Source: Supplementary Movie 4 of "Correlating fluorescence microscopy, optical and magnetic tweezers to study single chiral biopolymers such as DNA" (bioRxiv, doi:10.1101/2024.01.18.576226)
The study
The authors combine optical tweezers, magnetic tweezers and fluorescence microscopy in one instrument, to pull and twist single DNA molecules lying parallel to the focal plane. This is an in vitro experiment with no cells.

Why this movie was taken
It illustrates DNA supercoiling with a force clamp. One end of a roughly 15 kbp lambda DNA construct is attached to a 5 µm anchor bead fixed to the surface (top), the other to a 3 µm magnetic bead held in the optical trap (bottom). A rotating magnetic field turns the magnetic bead; feedback moves the stage carrying the anchor bead to hold the force constant (probably 0.5 pN, from the matching figure). Brightfield; the DNA is unlabelled, and an arrow marks the tether position. Three panels play side by side, showing the same pair in separate time windows: 0 to 4.96 s, 60.00 to 64.96 s and 122.56 to 127.52 s, at 40 ms exposure. Scale bar 2 µm. The direction of twist is not stated.

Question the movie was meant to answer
Does the distance between the two beads change as the DNA is twisted at constant force, and if so, how?

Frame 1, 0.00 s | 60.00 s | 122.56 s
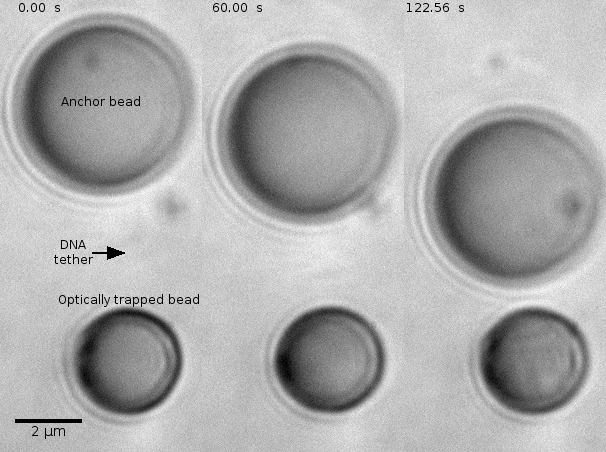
A single DNA molecule of about 15 kbp, with a contour length near 5 µm, joins the two beads. Turning the magnetic bead can store twist only if both strands are held at each end and neither is nicked, because otherwise the helix would swivel and relax. Twist is first taken up along the helix axis. Past a critical torque the DNA buckles, and in other single-molecule work each further turn adds to a plectoneme, an interwound loop that uses up tether length (PMC5449586). The clamp lets this appear as shortening: the stage brings the anchor bead closer, so force does not build up.

At 0 s the molecule is well extended, spanning a surface-to-surface gap of roughly 3.7 µm, plausible for DNA with little or no supercoiling at about 0.5 pN. At the start of the later windows the gap is about 2.9 µm and then 1.0 µm, while the trapped bead holds its place and the anchor bead has moved in. The larger loss in the second interval fits a slow pre-buckling phase followed by plectoneme growth, though the unlabelled DNA shows no plectoneme directly. Twist direction stays open, since near this force over- and underwinding can both shorten DNA.

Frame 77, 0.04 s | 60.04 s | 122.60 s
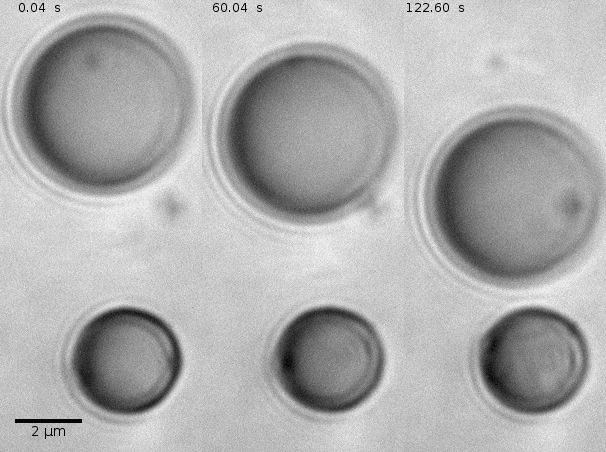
The DNA keeps its extension in all three windows over these 40 ms, within what can be seen. Spread evenly, the shortening between the windows averages only about 15 nm/s in the first interval and 30 nm/s in the second, or roughly 1 nm per frame, too little to notice here. The gaps do rule out a large sudden change, such as the tether breaking or a nick letting a big plectoneme unwind, in these moments.

The magnetic bead, however, probably turned. Its internal bright crescent and outline change between frames about equally in the first and second windows, and not detectably in the third, while it stays in the trap. Rotation of an uneven bead about the tether axis would do this, although wobble or a small shift in focus could contribute. Two frames cannot give its direction or rate, so the number of turns added remains unknown.

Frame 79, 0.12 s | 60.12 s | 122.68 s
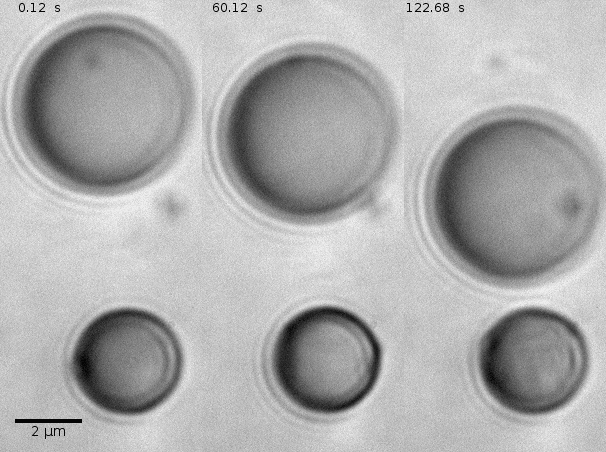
The magnetic bead is probably turning about the tether in the first two windows, which would pass twist into the DNA. In the first window a mark at one rim fades and the opposite flank stays dark; in the second a mark just inside that same rim moves out to it as a bulge, while the bead moves sideways by about 0.1 µm, as a bead tethered off its axis would when it turns. The rim mark and the dark opposite flank are both present in a single frame, so they are separate features or one mark plus its refraction, not one mark that has made half a turn. The order of views therefore suggests rotation, but 80 ms does not give its rate. In the third window bead and marks stay put, so rotation has probably paused there, though a whole number of turns per frame would look the same.

None of the tethers shortens visibly. At the average rates between the windows only 1 to 3 nm would be lost in this time, so the steady gaps cannot show whether twist is being stored.

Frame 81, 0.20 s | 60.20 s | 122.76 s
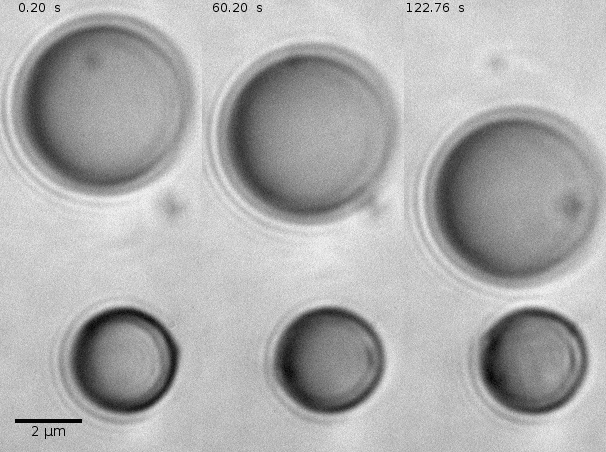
The magnetic bead goes through an ordered series of views in the first two windows, so torque is probably being applied to the DNA in the same way in both. In the first, a smooth outline is followed by a mark just inside one rim, which then reaches that rim as a bulge while the bead shifts sideways by about 0.1 µm. The second starts at the bulge, becomes smoother, and then shows a mark inside the same rim. Marks that come into view inside the rim and pass out over it are what an uneven bead would show when turning about the tether.

This mark is not the one that window opened with: it lies farther out and lower on the bead. A bead with several marks would bring them to the rim one after another, so the return of some mark need not be a full turn and no rate follows yet.

The third bead stays still through consecutive frames, supporting a pause. All three tethers keep their extension as far as can be seen over 80 ms.

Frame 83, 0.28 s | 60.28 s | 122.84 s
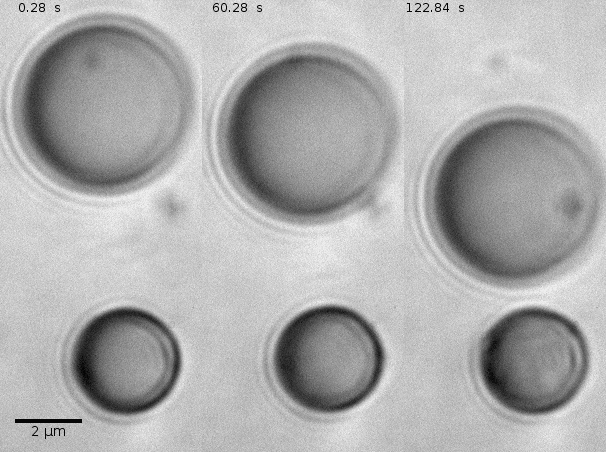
The magnetic bead goes on turning in the first two windows, probably in the same sense in both. In the first the rim bulge smooths, and a crescent appears inside that rim as the opposite flank darkens. In the second the mark moves from just inside the rim out to its edge, and the bead shifts slightly sideways, as the first bead did when its own mark reached the rim. The repeated order favours rotation over rocking, though it does not show whether the helix is being over- or underwound.

No view has yet recurred exactly in either window, so a full cycle takes longer than 280 ms, or under about 4 turns/s, unless whole turns are hidden between frames.

The second DNA is already giving up length. Its anchor bead has crept toward the trapped bead by about 10 nm since the window opened, too little to see between neighbouring frames, while the first tether has not changed. The third bead still does not turn visibly.

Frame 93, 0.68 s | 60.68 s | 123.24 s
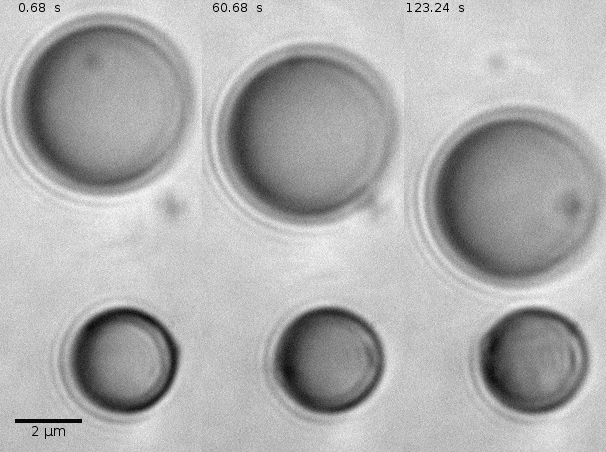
The magnetic bead returns to the same orientation after 480 ms in both of the first two windows, so it is probably making about 2 turns/s. In the first the sharp rim bulge seen at 0.20 s is back at 0.68 s; in the second the inner mark seen at 60.20 s is back at 60.68 s. The rim mark about 320 ms before the first bead's bulge looks similar but has a different shape and position, so it is probably another feature on the bead, not an extra turn. Faster turning that hides whole turns between frames is possible, but neighbouring frames resemble each other, which favours the slow reading.

The second DNA is shortening meanwhile. Its anchor bead has advanced about 25 nm since the window opened, or nearly 19 nm per bead cycle. Buckled DNA at 0.5 pN loses about 53 nm per turn in other work (PMC9802373), so perhaps only a third of this motion reaches the plectonemes, or the cycle is partly precession. The first tether keeps its length, as DNA below buckling would.

The third bead remains still, so its short tether is probably being held at constant twist.

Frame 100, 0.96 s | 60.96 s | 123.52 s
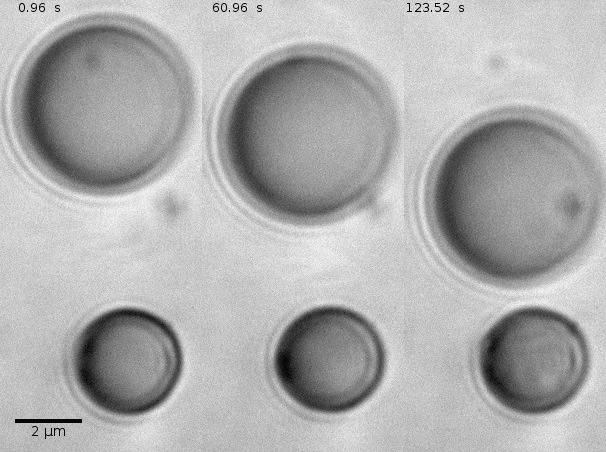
The second DNA goes on giving up length as the magnetic beads in the first two windows keep turning. Its anchor bead moves in by about 11 nm in this interval, some 37 nm since the window opened, whereas the first tether does not change. Steady loss under a constant force is what a growing plectoneme would give.

The second bead's mark leaves the inner side of one rim, another passes there about 160 ms later, and the opposite flank then darkens, the view last seen 480 ms earlier. The first bead also returns to its view of 480 ms ago, after a sideways shift. Views 160 ms apart resemble each other without matching, which fits several marks spaced around one turning bead.

At about 53 nm per turn, the shortening needs only about 0.7 net turns/s, against 2 turns/s suggested by the bead. Part of the motion may therefore be precession, or twist may be leaking at an attachment.

The third bead remains still, consistent with a supercoiled tether held at fixed twist.

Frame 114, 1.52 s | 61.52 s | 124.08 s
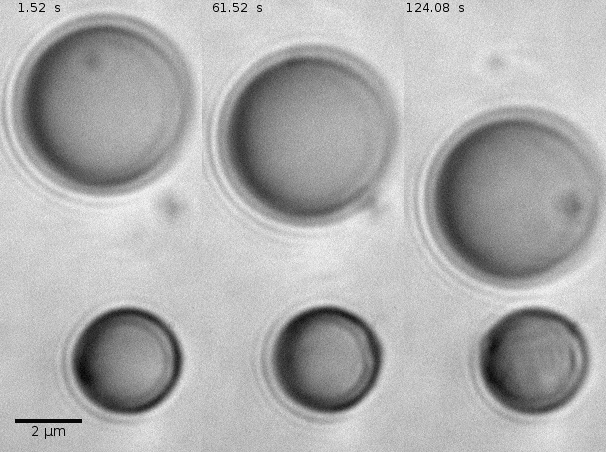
The repeating motion of the magnetic beads looks driven by the field, and the second DNA shortens steadily while it continues. In the second window the bead darkens on one flank, then its opposite rim turns angular as it shifts sideways; both views return in the same order after 480 ms. The first bead repeats over the same interval. Views in between do not match at 160 ms spacing, so one turn in 480 ms, about 2 turns/s, fits best, though faster aliased rates remain possible.

The second anchor bead has moved in by about 60 nm since this window opened, some 20 nm of it in this interval, at an even pace. Two turns per second would have cost fully coupled, buckled DNA about 150 nm, so only part of the turning seems to reach the plectonemes. The bead may precess with the field, or the DNA may absorb turns without extending its plectonemes, for instance by local melting if underwound.

The first tether does not change measurably. The third bead stays still and its tether short, consistent with retained twist.

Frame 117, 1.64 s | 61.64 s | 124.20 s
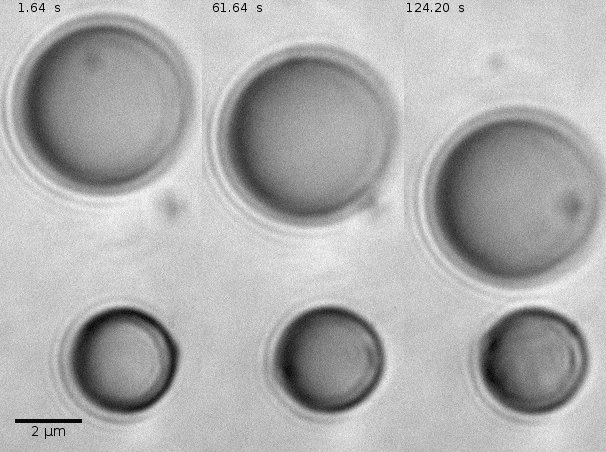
The magnetic beads in the first two windows go through the same views in the same order, which favours rotation about the tether over rocking. The first bead goes from a dark flank to a mark inside one rim, which then reaches that rim as the bead bulges and shifts sideways. The second starts near the bulge, becomes smooth and ends with a different mark inside the rim. The second bead shows views that the first reaches about 120 ms later, a quarter of the 480 ms cycle. These three frame steps are likewise only a quarter of a cycle, so several views passing in quick succession do not imply a fast turn.

The second tether has lost about 64 nm since its window opened, some 5 nm of it here, which is an even continuation. At about 2 turns/s, buckled DNA that took up every turn would have lost nearly three times as much. Some of the motion may not wind the helix, or some twist may be absorbed without plectoneme growth; brightfield cannot separate these. The third bead shows no turning.

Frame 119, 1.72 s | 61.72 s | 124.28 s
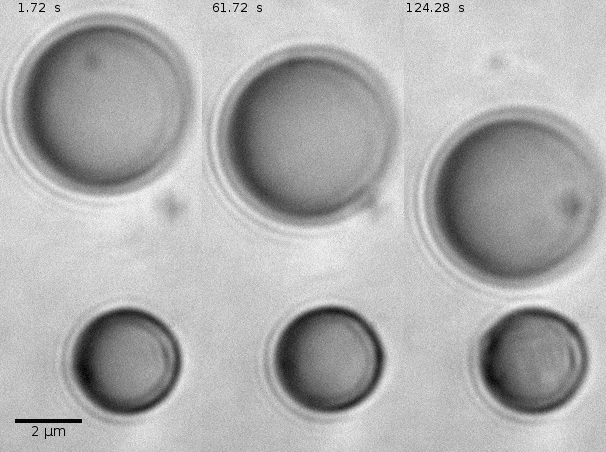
The two turning magnetic beads each pass through about a sixth of their 480 ms cycle. In the first window the bulged rim smooths, then a crescent appears just inside it as the opposite flank darkens; in the second the bead goes from an inner mark, through a mark at the rim, to a thick rim. The first bead moves sideways by nearly 0.1 µm as its bulge disappears, so the excursion belongs to the same cycle, as expected if the tether is attached off the turning axis.

The first tether still holds its length. That is not surprising: even if all the apparent turning so far, between three and four turns, entered the helix, it is under 0.3% of its 1,400 or so helical turns and probably below buckling near 0.5 pN. The second tether, probably already buckled, loses about 3 nm here, in line with the nearly 70 nm lost since its window opened. The third bead remains still.

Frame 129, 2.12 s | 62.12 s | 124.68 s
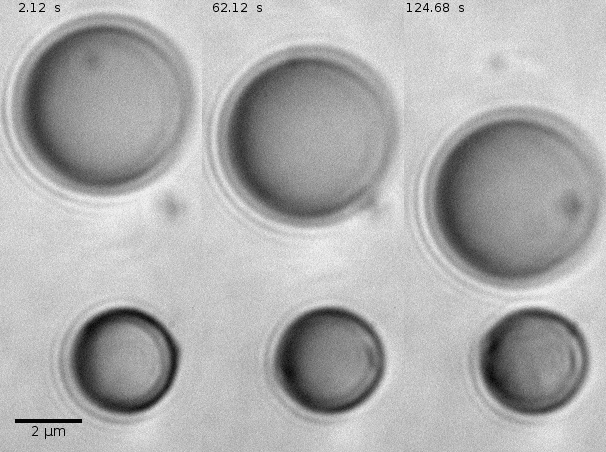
The second DNA loses another 15 nm or so, bringing its shortening to about 80 nm since the window opened, while the first keeps its length. The loss is even in time, as expected when a rotating bead adds twist at a steady rate to DNA that is already buckled.

The first magnetic bead's bulge at the end of this interval is the one seen 480 ms earlier. A mark at the same rim about 320 ms before it looks related, but sits differently and comes with another sideways position, about 0.1 µm away. These are probably two features of one bead, each with its own place in the cycle; the excursions recur with the views, which argues against thermal motion as their main cause. The second bead's inner mark likewise returns after 480 ms, with a similar but unlike mark in between.

About 2 turns/s for the bead would cost fully coupled DNA around 40 nm in these 400 ms, against 15 nm observed, so not all of it seems to enter plectonemes. The third bead is still.

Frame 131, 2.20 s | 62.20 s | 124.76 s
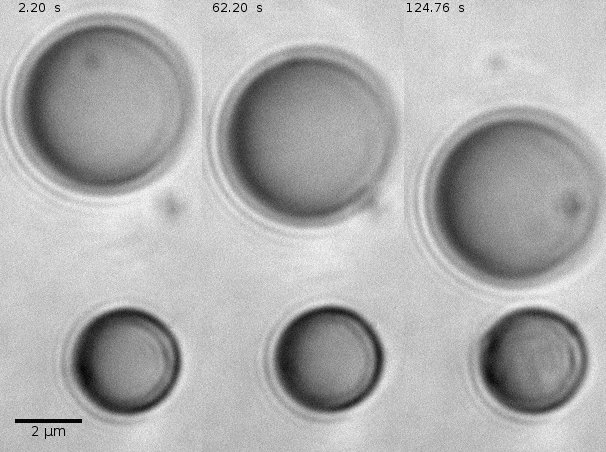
The first two magnetic beads take further consecutive steps of the same ordered cycle, about a sixth of a turn each if one cycle is one turn. In the first window the rim bulge flattens, then a crescent shows inside that rim as the opposite flank darkens. In the second the inner mark reaches the rim, which bulges, then becomes smooth and thick. Both beads keep a fixed place relative to each other in the cycle, which again favours ordered turning over random wobble.

In the second window the rim mark and a dark patch on the opposite flank appear together, so they are probably separate features, or one mark plus its refraction through the bead. Only the return of the whole set of views, every 480 ms, is a safe measure of turning.

The first tether keeps its length. The second loses about 3 nm in this step, as its gap goes on closing at roughly 40 nm/s. The third bead still shows no turning.

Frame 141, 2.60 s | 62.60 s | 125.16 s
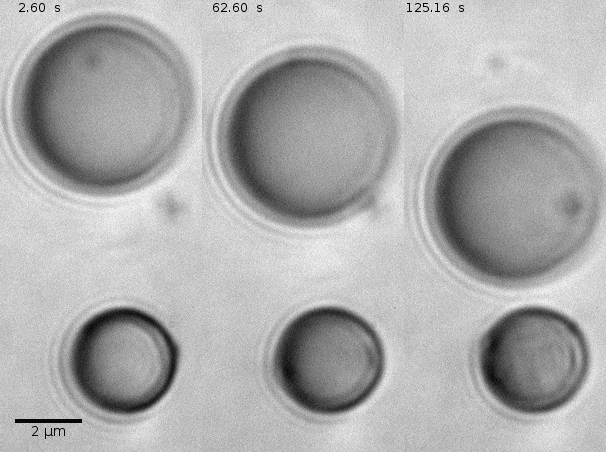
The second DNA has now lost about 100 nm since its window opened, with some 16 nm of that in this interval, so its supercoiling is probably building at a constant pace. The trapped bead stays in place along the tether to within about 10 nm, so the clamp, not a pull on the bead, takes up the slack.

The rim bulge of the first magnetic bead and the inner mark of the second both return after 480 ms, again together. That keeps the bead at about 2 turns/s if each cycle is a turn.

Net winding appears slower. The 0.9 µm lost in the first minute needs only about 16 turns after buckling at 53 nm each, plus perhaps 30 to 40 before it at 0.5 pN, or just under 1 turn/s, whereas 2 turns/s kept up for a minute would have added about 125. The present rate of nearly 40 nm/s likewise needs about 0.7 turns/s. The two estimates agree in saying that less than half of the bead's cycling winds the DNA, if the force is as assumed. The first tether is unchanged, and the third bead stays still, as if holding a fixed twist.

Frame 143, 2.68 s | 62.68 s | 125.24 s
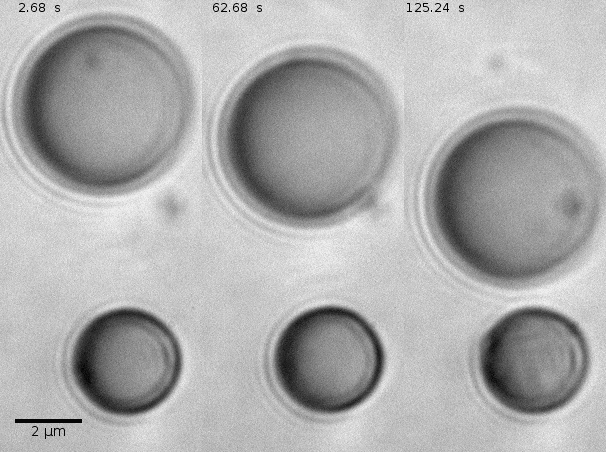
The two turning magnetic beads are probably following the rotating field, not tumbling thermally, because both return to the steps seen at 2.12 to 2.20 s, now 480 ms later and in the same relative phase. In the first window the rim bulge flattens, then a crescent appears inside it as the opposite flank darkens and the bead shifts sideways by under 0.1 µm. The second bead goes from crescent to bulge to smooth, thick rim, about a quarter of a cycle ahead of the first.

No shorter interval brings back every view, so the 480 ms repeat is best read as a single cycle. Marks spaced around the bead would account for the partial likenesses in between.

The second tether shortens by about 3 nm in these 80 ms, the same pace as before; the first does not change. So small a step fits slow plectoneme growth and shows no abrupt jump. The third bead stays still.

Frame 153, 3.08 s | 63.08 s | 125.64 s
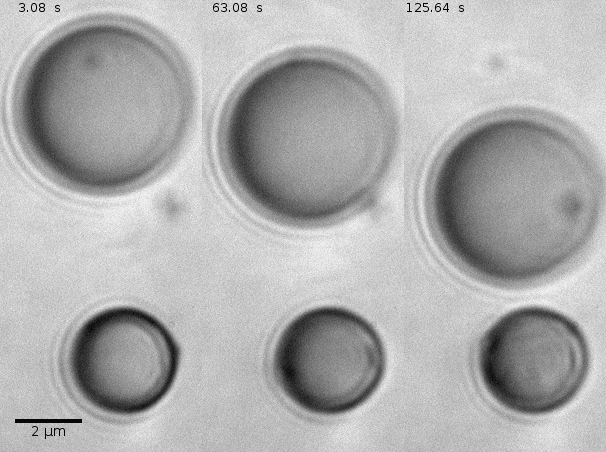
The second DNA has now shortened by about 120 nm since its window opened, including some 16 nm in this interval, so winding is reaching it steadily. The first tether is unchanged, which fits a molecule still taking up twist below buckling.

In the first window the magnetic bead goes from crescent and dark flank through a rim mark and a smooth rim back to the full bulge. The bulge and the second bead's inner mark are the views of 480 ms before. Somewhat similar rim marks come about 160 ms apart, but they differ in detail, as three features around one bead would. About 2 turns/s is therefore favoured, unless turns are hidden between frames.

At that rate the second window has seen six to seven turns, which would have cost fully coupled, buckled DNA at 0.5 pN about 340 nm, nearly three times what was lost. A higher force than assumed would reduce the loss per turn; otherwise some of the bead's motion does not wind the helix. The third bead stays still, its tether short.

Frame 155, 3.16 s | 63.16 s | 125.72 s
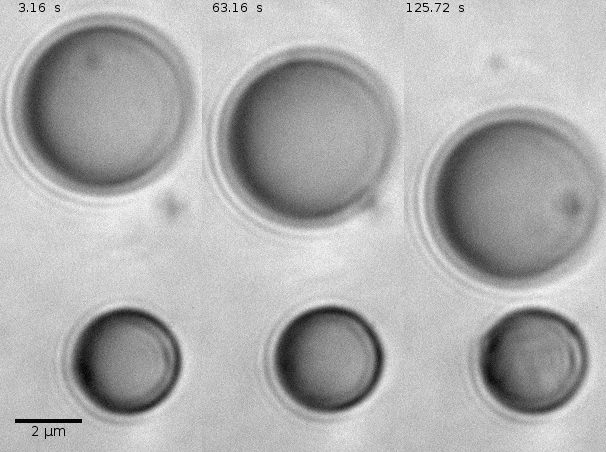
The DNA's resistance to twist probably does little to slow the magnetic beads, because the first two repeat the steps seen at 2.60 to 2.68 s, again 480 ms later and in the same relative phase. The first bead loses its rim bulge, then shows a crescent inside that rim with a darkened opposite flank and a sideways shift of under 0.1 µm; the second goes from inner mark to rim mark to a smooth, thick rim. Thermal slipping would blur this repeat, and a bead stalling against the tether would let the two windows drift out of step. In other magnetic-tweezers work, buckled DNA near 0.5 pN resists with roughly 10 pN·nm, usually far below the magnetic torque.

Such locking would also suit driven rocking or precession, so the bead alone does not establish net winding. The second tether does: it shortens by about 3 nm here and by more than 120 nm since its window opened, whereas the first keeps its extension. The third bead stays still.

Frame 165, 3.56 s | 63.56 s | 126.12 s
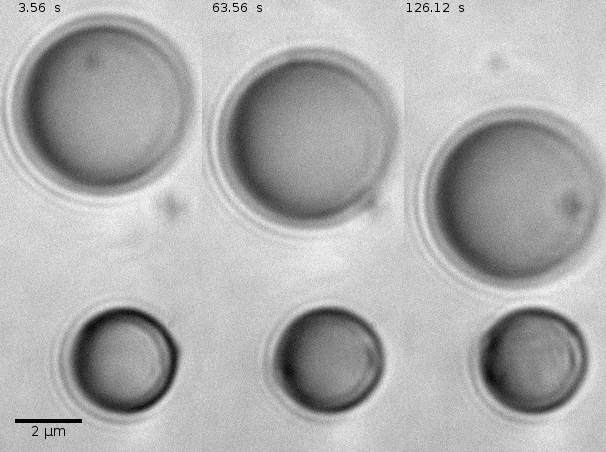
The first two magnetic beads stay in step with the field, which strengthens the case for locked, driven motion over tether-limited slipping. The first bead is back at its rim bulge and the second at its inner mark, the pairing also seen at 1.64, 2.12, 2.60 and 3.08 s: five matches 480 ms apart, with no visible drift over nearly 2 s. Within the interval other marks pass the same rim, but none restores the full view.

The second DNA keeps losing length under this drive. Its anchor bead has come in by about 140 nm since the window opened, some 16 nm in this interval, and the pace has not varied. In other work extension falls linearly with added turns once DNA has buckled (PMC5449586), so the even loss fits steady plectoneme growth by a bead turning at constant speed, at nearly 19 nm per cycle. The first tether shows no such loss, although its bead makes the same motion, so the shortening depends on the twist already stored and not on the bead's motion alone. The third bead and its short tether show no turning.

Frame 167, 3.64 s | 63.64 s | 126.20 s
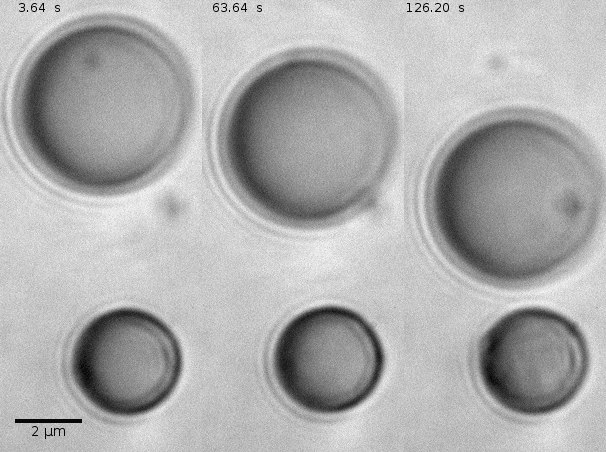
The magnetic bead is still being driven through ordered steps in the first two windows. The first bead loses its rim bulge, passes through a smooth rim, then shows a crescent inside that rim as the opposite flank darkens and the bead shifts sideways by under 0.1 µm. The second goes from inner mark to rim mark to a smooth, thick rim. Both follow the same steps as at 2.12, 2.60 and 3.08 s, so field-locked motion still fits best, though the repeat itself cannot separate full turns from precession.

Even if every 480 ms cycle is a turn and all of it is stored, the first DNA has gained fewer than eight turns in this window, far short of the 30 to 40 I estimated for buckling near 0.5 pN. Its steady length is therefore expected. The second tether loses about 3 nm here and has given up some 140 nm since its window opened, as DNA past buckling should, though at about a third of the loss per turn expected. The third bead stays still.

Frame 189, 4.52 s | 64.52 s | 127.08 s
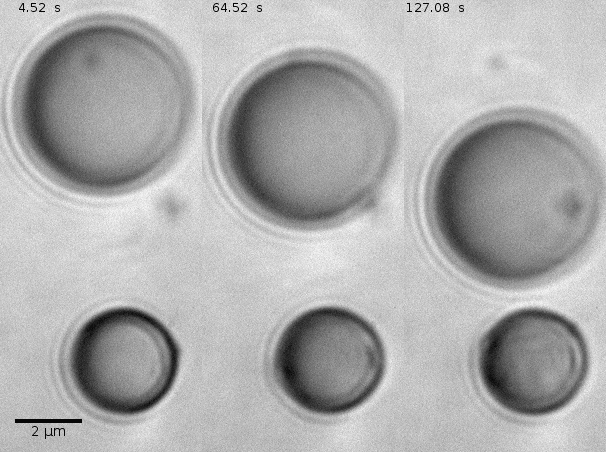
The second DNA has shortened by about another 35 nm: over this longer interval its anchor bead has visibly come closer, while the trapped magnetic bead stayed in the trap. This is the same pace of nearly 40 nm/s as earlier in the window, now some 175 nm in total, so it is a continuation and not an onset. It would take about two-thirds of a turn of plectoneme growth at 53 nm per turn, against nearly two turns of the bead, so net winding still looks slower than the bead's cycling.

The first magnetic bead is back at its bulged rim and the second at its inner mark, the pairing last seen 960 ms ago, or two 480 ms repeats. Locking to the field therefore still holds.

The first tether keeps its extension, as DNA below buckling would. The third bead does not turn, but its gap has narrowed by roughly 20 nm since its window opened, far more slowly than the second, perhaps as the clamp settles or the stage drifts.

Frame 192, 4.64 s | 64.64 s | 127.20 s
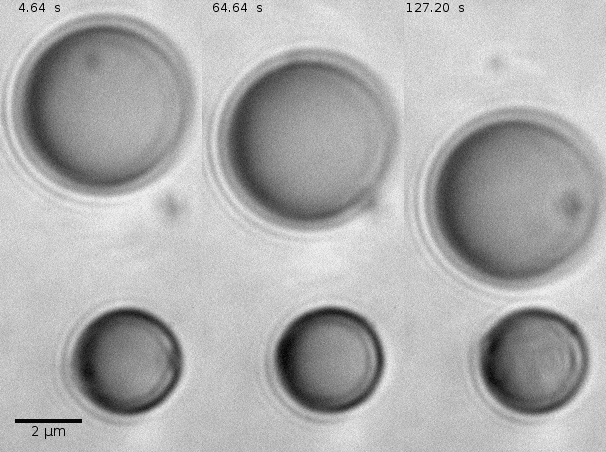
The magnetic bead keeps turning in the first two windows through a quarter of its 480 ms cycle. The first bead loses its rim bulge, becomes smooth, shows a crescent as the opposite flank darkens, then carries a mark inside the rim as it shifts sideways by nearly 0.1 µm. The second goes from inner mark to rim mark and a smooth, thick rim with a dark opposite flank, about a quarter of a cycle ahead of the first. The first bead's closing mark is of the kind the second began with, so the joined sequences only link the two phases and do not close a full cycle.

The second anchor bead advances by a further 5 nm, on the same steady line as before. A quarter of a turn, if fully stored in buckled DNA, would cost about 13 nm, so again only part of the motion seems to feed the plectonemes. The first tether keeps its extension; the third bead stays still.

